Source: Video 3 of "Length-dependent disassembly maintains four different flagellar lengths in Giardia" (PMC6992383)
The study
The authors use live imaging and mathematical modelling to ask how the parasite Giardia lamblia sets the lengths of its eight flagella, which form four pairs (anterior, posteriolateral, caudal, ventral). Each axoneme has a stretch inside the cell body and a membrane-bound stretch outside it. Intraflagellar transport (IFT) is motor-driven traffic of protein assemblies ("trains") along flagella.

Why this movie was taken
To follow IFT in a living, untreated trophozoite so that the flagellar pairs can be compared. The cell expresses IFT81, an IFT-B protein, tagged with mNeonGreen from its own genomic locus. It is attached to a dish and embedded in low-melt agarose to limit movement. Single panel, spinning-disc confocal, one channel, apparently shown with inverted contrast (dark = more IFT81). About 13 frames per second, played in real time; the printed clock runs from 0.00 to 26.32 s. The file repeats frames (761 frames, about 330 distinct). Scale bar 5 µm. No flagella or other structures are labelled in the frames.

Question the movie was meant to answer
Where is the tagged IFT81 in the cell, and how does its signal behave over time along the flagella?

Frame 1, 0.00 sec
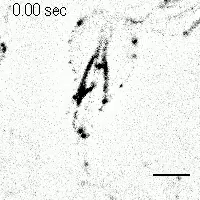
A *Giardia* trophozoite swims and attaches using eight flagella, in four pairs, that grow from basal bodies near the front of the cell. Each axoneme first runs through the cytoplasm without its own membrane, then leaves through a flagellar pore and continues as a membrane-bound flagellum. In other flagellated cells, kinesin-2 carries IFT trains and their cargo, including tubulin, to the tip, where axonemes gain and lose subunits, and dynein returns the trains. IFT81 is an IFT-B subunit that helps bind tubulin, so its tag reports where trains gather and move. The recording will test whether this traffic differs between pairs, which must hold different lengths within one shared cytoplasm.

At the start, IFT81 is already spread unevenly. It is densest along two tracks, 7 to 8 µm long, that spread apart toward the rear and end in compact spots. Posteriolateral axonemes angle outward in just this way before leaving the body (PMC4931700), so these are probably their cytoplasmic parts, with pores at the ends. The two spots flanking the cell front lie where anterior axonemes leave the body, so they are probably anterior pores, and the faint arch between them probably the anterior axonemes. A short branch sits between the tracks and another lies across the heavier one. Elsewhere IFT81 thins to separate dots along faint curves, as expected for trains spaced along external flagella. One frame cannot show direction, and signals at the edges may belong to neighbouring cells.

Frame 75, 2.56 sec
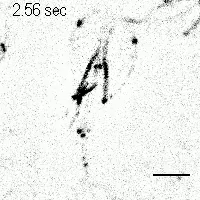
IFT trains are moving both ways along external flagella while the dense IFT81 pools stay put. On the curved flagellum beside the lighter track, which carries the shorter branch, a punctum that starts near the middle runs to the flank spot, covering about 5.4 µm in 1.5 s, or 3.4 µm/s. From 1.2 s another train goes the opposite way, toward the track's end, at about 2 µm/s. If the flank spot is an anterior pore, the first train is retrograde and the second anterograde. The steady course along a curve argues against free diffusion.

The same traffic runs on other flagella. On the opposite flank, a train moves in to its flank spot at about 3.2 µm/s between 0.9 and 2.5 s. Behind the lighter track, a bright train runs forward to the track's end by 1.6 s, at about 3 µm/s. At the rear, a train leaves the paired posterior spots at about 1.2 s and moves at 1.7 µm/s toward the single spot behind them, as expected for an anterograde train between a caudal pore and its tip. The filament behind the heavier track changes from curved to straighter, so some shifts there reflect bending rather than transport.

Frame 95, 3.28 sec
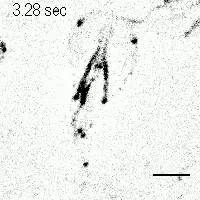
A probable flagellum on the flank of the heavier track is bending in a slow-out, fast-back pattern, carrying its IFT81 with it. The branch points toward the other track, swings out to a separate hooked rod at 2.64 s and folds back against the track within one 0.08 s frame. It then opens gradually until 3.20 s and snaps shut again by 3.28 s. The whole branch sweeps sideways, as bending would do and trains running along an axoneme would not. It may belong to a ventral flagellum, but attached wild-type cells beat that pair at about 9 Hz (PMC3150270), far faster than this. Agarose or a partly stuck flagellum could slow it. The short branch of the other track barely moves.

At the rear, the train that left the paired spots reaches the single posterior spot at about 3 s and merges with it; the spot then looks stronger. This fits delivery to a caudal tip. Beside the lighter track's end, a dot moves about 1.6 µm toward the flank spot in 0.7 s, just after an outward-going train reached the same place. If the flank spot is a pore, this is a retrograde train, perhaps starting back from a tip here, rather than a train leaving the track-end pool.

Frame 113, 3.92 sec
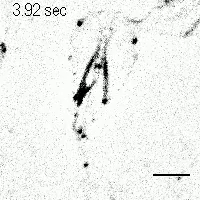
Trains keep travelling on both flank flagella while the IFT81 pools hold steady. Beside the heavier track, a train moves away from the flank spot toward the rear at about 3.5 µm/s, one of the clearest runs so far. On the opposite flagellum, a diffuse signal moves toward its own flank spot at roughly 3 µm/s, close to the noise. The flank spots sit symmetrically beside the cell front, joined by a faint arch, as anterior pores fed by anterior axonemes should. On that reading the first train is anterograde and the second retrograde, so both directions of IFT are being seen on this pair.

The single posterior spot stays stronger after the train joined it, consistent with IFT81 lingering at a caudal tip instead of returning at once.

The bending branch opens by only a few degrees after its closure at 3.28 s, then stays angled toward the other track. Its posture changes smoothly from frame to frame, so this is a real hold and not a fast beat caught at one phase. Its base merges with the track, probably by overlap rather than new IFT81 recruitment.

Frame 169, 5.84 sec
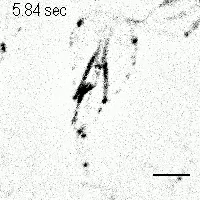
IFT runs in both directions on the flagellum beside the lighter track. From about 4.4 s, one dot moves toward the flank spot at roughly 2 µm/s, and by 5.84 s several dots are strung along the path. Meanwhile a train leaves the flank spot at about 5.0 s and travels outward at 3.2 µm/s, so the two streams pass each other on the same curve. On the opposite flank, a bright train runs forward from 4.4 s at about 2.7 µm/s and crosses an outward-going one near 4.7 s. If the flank spots are anterior pores, the forward trains are retrograde and the outward ones anterograde.

Behind the lighter track, another train advances from near the paired posterior spots toward the track's end at about 2.6 µm/s. It could be retrograde on a posteriolateral flagellum, returning to the pore at the track's end, or it could be on the far part of the anterior flagellum, which passes close by.

The IFT81 pools stay put. The bending branch forms a broad wedge and hardly changes angle for nearly 2 s, so this is a resting posture and not a rapid beat.

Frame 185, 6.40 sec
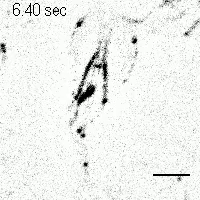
Trains on the flagellum beside the lighter track pass one another in opposite directions. One moves about 1.9 µm toward the flank spot between 5.84 and 6.40 s, at 3.4 µm/s, while the train that left the flank spot near 5.0 s continues outward. Between the lighter track's end and the paired posterior spots, traffic is also two-way: a bright train closes on the track-end pool while a fainter one leaves it, and they cross at about 5.95 s. On the opposite flank, the bright forward train nears its flank spot. Two-way movement at similar speeds on each path is what IFT predicts and what slippage of a flagellum cannot give.

On the heavier track, the bending branch holds its wedge until about 6.24 s. By 6.40 s it has swung out into a thick rod with a visible gap between it and the track. The wedge was therefore at least partly two overlapping structures, which supports bending over new IFT81 recruitment. The thin filament behind it also changes bend, probably as part of the same flagellar motion or pulled along by it.

The track-end pools and compact spots stay in place.

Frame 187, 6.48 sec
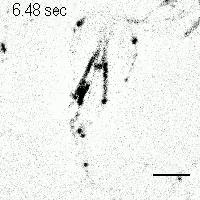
The bending branch snaps back against the heavier track within a single frame interval. It pivots about its posterior base by roughly 20°, which closes the gap seen at 6.40 s, and its free end moves nearly 1 µm in 0.08 s. That is over 10 µm/s, several times faster than the trains here, so the structure itself is moving and carrying its IFT81 along. Axonemal dynein could drive this directly, or slow bending could have stored strain that was suddenly released; the tag cannot tell these apart. The darker merged patch is probably overlap again, not recruitment. The thin filament behind changes from nearly straight to hooked in the same step, consistent with one connected flagellum or two that are mechanically coupled.

On the flagellum beside the lighter track, the rearmost dot moves about 0.3 µm toward the flank spot, one more step of the train already being followed. The lighter track's end pool and the compact spots hold still, so the whole cell is not shifting.

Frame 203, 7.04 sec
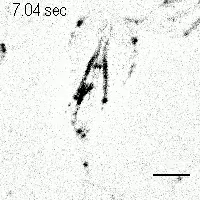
An IFT train keeps running toward the flank spot beside the lighter track. The rearmost dot advances in each successive frame, covering about 1.6 µm by 6.96 s at roughly 3.4 µm/s. Near 6.85 s it meets signal moving outward along the same curve, so the streak at 7.04 s is probably two trains passing rather than one growing. On the opposite flank, the forward train reaches its flank spot by about 6.5 s, and from 6.7 s another leaves it at about 2.7 µm/s. Arrival followed by departure is what a pore, where trains enter and leave the external flagellum, should show.

The bright train that reached the lighter track's end pool at about 6.5 s does not reappear beyond it. The stretch behind the pool is therefore more likely a separate posteriolateral flagellum whose pore lies there than the far part of the anterior one.

After its snap, the bending branch reopens steadily, by nearly 8° from 6.64 to 7.04 s. The thin filament behind it settles into a smooth arc linking the heavier track's end to the paired posterior spots, consistent with a flagellum bending there.

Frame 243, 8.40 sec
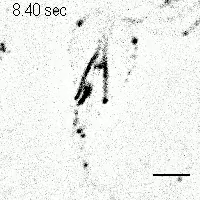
The bending branch on the heavier track repeats its slow opening and sudden closure. It draws away into a separate rod by 7.12 to 7.20 s, snaps back by 7.28 s, then opens gradually through an oblique wedge until it stands clear again at 8.40 s, about 3 µm long. Frame-to-frame change is small between snaps, so the pattern is resolved: about one cycle per second here, far slower than the 9 Hz known for ventral flagella in attached cells (PMC3150270). The gap opens again without obvious loss of signal, so the wedge is best explained by overlap. The thin filament behind also changes bend, so the two are probably connected or coupled.

IFT continues both ways on the flagellum beside the lighter track. The forward train comes within about 1.3 µm of the flank spot by 7.7 s, and another heads outward from about 7.5 s at roughly 3.5 µm/s. A further dot near 5 µm from the flank spot barely creeps, so some trains may pause. From about 7.8 s a faint train also returns from the single posterior spot toward the paired spots at about 1.8 µm/s, so caudal IFT also runs in both directions.

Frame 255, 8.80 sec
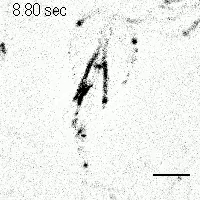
The bending branch closes against the heavier track within one frame interval, then begins to reopen slowly. The gap present at 8.40 s is gone by 8.48 s, and the branch moves only about 3° outward by 8.80 s, with its free end narrowing to a point. This repeats the closures after 6.40 and 7.20 s. The smooth change from frame to frame makes hidden fast beating unlikely. The filament behind it hooks, straightens by 8.72 s and hooks again, so it moves at the closure but does not simply mirror the branch.

Beside the lighter track, IFT81 dots remain strung along the flagellum, and one begins moving outward from near the flank spot. At the rear, a faint caudal train is still on its way from the single spot toward the paired spots. On the opposite flank, faint IFT81 links the compact spot to the arch at the cell front. This favours an anterior axoneme reaching its pore there, so trains moving toward a flank spot are probably retrograde. The reservoirs persist.

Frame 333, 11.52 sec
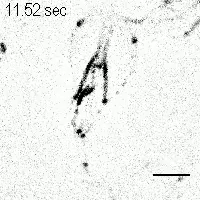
Outward IFT dominates the lighter side of the cell. On the flank flagellum, one train leaves the flank-spot region at 8.9 s at 3.3 µm/s, then slows to about 0.5 µm/s some 4 µm out from 9.7 s. Another follows from 10.0 s at 3.7 µm/s, and a third nears the track's end by 10.6 s. Behind the pool, trains set off from the track's end toward the paired posterior spots at about 10.1 and 11.2 s, at roughly 3 µm/s. These are probably anterograde trains on an anterior and a posteriolateral flagellum that almost touch at the pool, though a few trains might pass it on one longer flagellum. In *Chlamydomonas*, trains pause when their membrane cargo sticks to a surface (PMC3679542), a possible cause of the slowing here.

On the opposite flank, a train runs forward at 2.8 µm/s from 9.0 s. At the rear, another goes out to the single posterior spot by about 10 s.

From about 10.2 s, a faint IFT81 patch moves along the strand from the bending branch's free end toward the short branch, at about 1 µm/s. The strand is therefore probably a flagellum carrying IFT, perhaps a ventral one. The bending branch holds its wedge and opens slowly, without a closure in this interval.

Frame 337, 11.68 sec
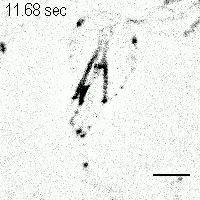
IFT trains run away from the flank spot beside the lighter track and, separately, away from the track's end toward the paired posterior spots. Three well-spaced dots, two beside the track's end and one behind it, each slip about 0.4 to 0.7 µm along the curve in 0.16 s, roughly 2 to 4 µm/s. Their paths continue those already under way before 11.52 s, and their steps are shorter than the gaps between them, so matching is reasonable. If the flank spot and track-end pool are pores, all three are anterograde, two on the anterior flagellum and one on the posteriolateral. With the earlier traffic toward the flank spot, this is two-way IFT. The pools stay still, which argues against cell drift.

The bending branch swings out to a separate rod at 11.60 s, briefly opening a gap, then snaps closed on the heavier track by 11.68 s, its first closure for about 3 s. The faint strand slants with its free end, suggesting that they are connected.

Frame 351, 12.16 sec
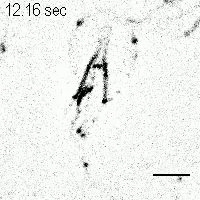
Outward trains slow and collect beside the lighter track's end. The leading one on the flank flagellum reaches the edge of the track-end pool, about 8.8 µm along the curve from the flank spot, by about 12.0 s and stops there. The one behind it slows from about 2 to 0.5 µm/s, still short of the pool. Stopping at the edge of the pool is what a train reaching the tip of the anterior flagellum would do, so that tip may lie here, although published anterior flagella are nearer 12 µm (PMC4931700) and part could run out of focus. The third dot, behind the pool, continues outward past a train coming the other way near 12.1 s. Opposite movement at the same time cannot come from the flagellum slipping, so these are trains. Near the flank spot, a faint train moves in toward it.

The bending branch reopens steadily: its free end moves about 0.6 µm toward the other track by 12.16 s, leaving an oblique, curved branch. This slow phase is well resolved and contrasts with the closure at 11.68 s. The filament behind it loses its kink by 11.76 s. The IFT81 reservoirs persist.

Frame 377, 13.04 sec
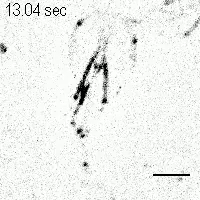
A train sets off back toward the flank spot from the place where the last outward train stopped. The outward dot waits at the edge of the lighter track's end pool from about 12.0 s; from about 12.45 s a dot leaves there and advances at 3.0 µm/s, passing a nearly stationary train at about 12.9 s. This is what turnaround at an anterior flagellar tip should look like, and in other flagella outgoing trains are remade into returning ones at the tip (PMC11349379). The stationary dot about 7.6 µm from the flank spot stays in place for nearly 1 s, probably a paused train. Behind the pool, another train leaves the track's end at about 12.85 s and moves toward the paired posterior spots, as if starting out from a posteriolateral pore.

The bending branch closes twice here. It springs out to a rod at 12.24 s, snaps back by 12.32 s, opens again until 12.96 s and snaps back by 13.04 s, so closures now come about 0.7 s apart. Its posterior base and the track's end spot are then distinct, supporting overlap of two structures. A dot at the trailing filament's bend holds still from 12.72 s, perhaps a paused train. The IFT81 pools persist.

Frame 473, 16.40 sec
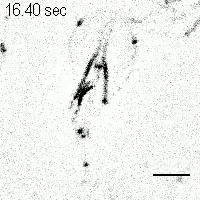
The bending branch on the heavier track opens very slowly, from lying almost along it at 13.04 s to an oblique posture at 16.40 s. No closure interrupts this, whereas two came within a second just before, so its rhythm is irregular and slow compared with normal ventral beating.

IFT continues beside the lighter track. The train heading for the flank spot goes on at about 3 µm/s until it is 3 µm away at 14.4 s, where IFT81 stays for about 0.7 s. From 15.1 s a train then moves outward from that place at 3.0 µm/s. This could be a train reversing or one train meeting another; in other flagella, mid-axoneme reversal is unusual. The formerly paused train moves on outward to the track's end by 13.9 s. On the opposite flank, trains leave the flank spot from about 13.5 s at 2.5 µm/s. Behind the pool, outward trains move toward the paired posterior spots.

The heavier track's end spot, compact until about 14.7 s, is spread out by 16.40 s, with a faint streak just beyond it. IFT81 may be leaving a pore there, but a flagellum tilting or changing focus could look the same. The pools and flank spots persist.

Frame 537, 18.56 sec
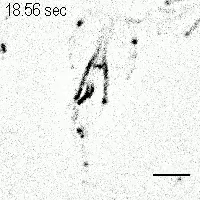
Trains move inward on both stretches beside the lighter track. Behind it, a bright train runs from near the paired posterior spots to the track's end between 16.6 and 17.7 s at 3.6 µm/s and does not reappear beyond the pool. It is probably retrograde on a posteriolateral flagellum, reaching its pore. On the flank flagellum, an outward train reaches the pool's edge at about 16.6 s and a dot heads back from there by 16.8 s at 2.8 µm/s, before the posterior train arrives. So the two are different trains, and the dot fits another turnaround at an anterior tip beside the pool. The returning train is still on its way to the flank spot at 18.56 s.

The single posterior spot loses the extra IFT81 it has held since the early train arrived, so material is probably leaving the caudal tip.

The heavier track's end spot is compact again, so its spreading at 16.40 s did not show lasting IFT81 release. The bending branch swings out and by 18.56 s separates as a hooked, forked form with its own base beside that spot, strongly supporting two overlapping structures. The faint strand from the short branch is no longer visible, probably because it moved or emptied.

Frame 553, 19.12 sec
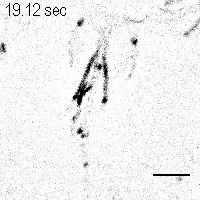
The bending flagellum snaps back across the heavier track's end by 18.64 s, its first closure since 13.04 s, then keeps a similar oblique posture for about 0.4 s, opening only slightly. Its base remains distinct beside the track's end spot, so the dark crossing is overlap. The filament behind changes shape at the closure and is kinked by 18.72 s. It has shifted in this way at most of the closures so far, while the flagellum beside the lighter track does not, so the link is local: probably one connected flagellum or two coupled ones. A faint strand toward the short branch returns by 18.96 to 19.12 s. The short branch itself shrinks from a bridge to a compact dot, perhaps a flagellar segment tilting out of the focal plane or IFT81 redistributing.

On the flank flagellum beside the lighter track, an IFT train runs toward the flank spot at about 2.8 µm/s, probably retrograde, and another dot appears behind it. At the rear, a faint train moves from the single posterior spot toward the paired spots from about 18.2 s, at 2 µm/s, the likely return of IFT81 from the caudal tip. The flank spots and the lighter track's end pool stay put.

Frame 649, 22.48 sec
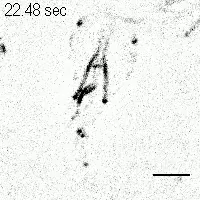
An outward IFT train stands out beside the lighter track. It leaves the flank spot at about 19.4 s, runs steadily at 2.7 µm/s for 3 µm, then slows and nearly stops 4 to 5 µm out by 22 s. The two dots at 19.68 and 20.24 s are this one train, so its direction is away from the flank spot and probably anterograde. On the opposite flank, another train leaves its flank spot region at about 19.9 s at 2.6 µm/s and runs more than 5 µm. At the rear, the faint caudal train completes its return to the paired spots by about 19.8 s.

The bending flagellum on the heavier track opens until 20.56 s, snaps shut by 20.72 s, then opens again until it points toward the other track at 22.48 s. The dark mass changes with posture, again favouring overlap over IFT81 recruitment.

The short branch's compact dot becomes a bridge again by 19.68 s. From about 19.3 to 20.3 s, an IFT81 patch moves from that branch along the strand toward the bending flagellum, at roughly 2 µm/s. The short branch may therefore be a pore feeding that flagellum, which would fit the ventral pair.

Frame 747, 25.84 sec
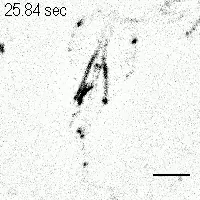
The bending flagellum now cycles faster around a fixed base beside the heavier track's end. It snaps shut at about 22.64, 23.28, 24.1 and 25.1 s, opening smoothly between, so cycles last 0.6 to 1.0 s. Each opening ends in a separate rod with a gap, as at 24.08 s. IFT81 looks densest when rod and track overlap, so bending again explains the change better than recruitment.

A spur about 1 µm long on the outer side of the lighter track's end pool at 23.60 s is probably a train at the anterior flagellum's far end. From about 23.3 s a dot moves from there toward the flank spot at 1.7 µm/s, slower than most trains, and is about halfway by 25.84 s. Ahead of it, IFT81 that had been nearly still 4 to 5 µm out moves in toward the flank spot from 23.5 s at 2.7 µm/s. Behind the pool, trains pass both ways.

The paired posterior spots and the single spot behind them fit caudal pores and a caudal tip, since trains have run between them both ways. The tracks and compact spots persist after nearly 26 s. They fade modestly, as bleaching could explain, so trains come and go without emptying the pools.

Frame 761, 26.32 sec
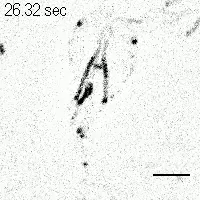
The bending flagellum on the heavier track opens again around its fixed base. It keeps an oblique, hooked posture until about 26.08 s, then draws off the track, standing by 26.32 s as a separate rod about 3 µm long with its own base beside the track's end spot. A clear gap opens along most of its length, so the earlier dark mass was largely overlap rather than IFT81 recruitment. The recording ends before the closure that has followed every earlier opening of this kind. As it opens, the faint strand toward the short branch fades and the filament behind loses its kink, which again suggests connected or coupled movement.

Beside the lighter track, IFT81 dots still mark the curve from the flank spot to the track's end. A new dot leaves the edge of the track-end pool toward the flank spot from about 26.0 s, while a fainter one seems to slip the opposite way.

The pools and compact spots persist to the end, so IFT81 combines lasting local accumulation with two-way, motor-speed traffic. Anatomy makes the flank spots anterior pores and the track ends posteriolateral pores, although nothing in the frames labels them.

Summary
*Giardia* extends each axoneme through the cytoplasm to a pore and then into an external flagellum, with IFT trains moving between base and tip. At 0.00 s IFT81 was already concentrated on two diverging tracks, probably the cytoplasmic posteriolateral axonemes, in their end pools, and in compact spots on the flanks and at the rear. External curves carried only sparse dots.

Trains ran both ways throughout. On the flagellum beside the lighter track, they moved in to the flank spot (0.0–1.5, 5.6–7.7 and 12.5–14.4 s) and out from it (5.0–6.2, 8.9–11 and 19.4–20.6 s), mostly at 2–3.7 µm/s. The opposite flank showed the same. If the flank spots are anterior pores, inward trains are retrograde and outward ones anterograde. Trains seemed to turn back beside the lighter track's end at about 12.4 and 16.7 s, perhaps at an anterior tip. At the rear, a train reached the single spot at about 3 s, which then held extra IFT81 until about 17 s; faint trains returned from it at 7.8–9.1 and 18.2–19.8 s. This fits a caudal tip.

A probable flagellum beside the heavier track opened slowly and snapped shut within about 0.1 s, fourteen times at irregular intervals of 0.6–5.6 s. Gaps at 6.40 and 26.32 s show that its dark wedge was largely overlap, not IFT81 recruitment. The tracks and main pools persisted with modest fading, so moving trains coexist with lasting local pools.

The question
The movie answers this largely. IFT81 is concentrated on the two tracks, at their ends, in the flank spots and at the rear, and is sparse along external flagella. The dense sites persist while single trains travel at motor speed in both directions on both flank flagella, on the stretch behind the lighter track's end, and between the posterior spots. Some trains pause for about a second.

Pair identities come from anatomy, not labels: flank spots as anterior pores, track ends as posteriolateral pores, paired rear spots as caudal pores. The stretch behind the lighter track's end is probably a posteriolateral flagellum, because the brightest trains from the rear stop at the pool, but a few faint ones may pass it. Caudal trains moved at about 1.7–2.1 µm/s, slower than most others, but few were seen in one cell. The movie does not give a fair comparison of train frequency or size between pairs, and it does not show how their lengths are set.

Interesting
1. IFT81 is denser toward the rear of the tracks than near the cell front, where basal bodies should lie. Trains may load or accumulate nearer the pores. The gradient is clear, but its cause is uncertain because tilt could contribute. Z-stacks with basal-body and axoneme markers, plus photobleaching recovery, would test this.

2. The thick, IFT81-rich rod opens slowly and snaps shut, nothing like the 9 Hz beat of ventral flagella in attached wild-type cells (PMC3150270). A flagellum catching on agarose or on its own cell body and then springing free would do this; so would irregular dynein activity. Whether it is a ventral flagellum is unsure. Imaging with a membrane or tubulin marker, with and without agarose, would separate these.

3. The filament behind the rod changes shape when the rod snaps shut, whereas the flagellum beside the lighter track does not. A faint strand, along which IFT81 patches move (10.2–11.5 and 19.3–20.3 s), also links the rod to the short branch. Strand, rod and filament could be parts of one ventral flagellum leaving a pore at the short branch, or separate flagella in contact. I am confident of the association, but not of the cause. Faster three-dimensional imaging or local laser ablation of the rod would test it.

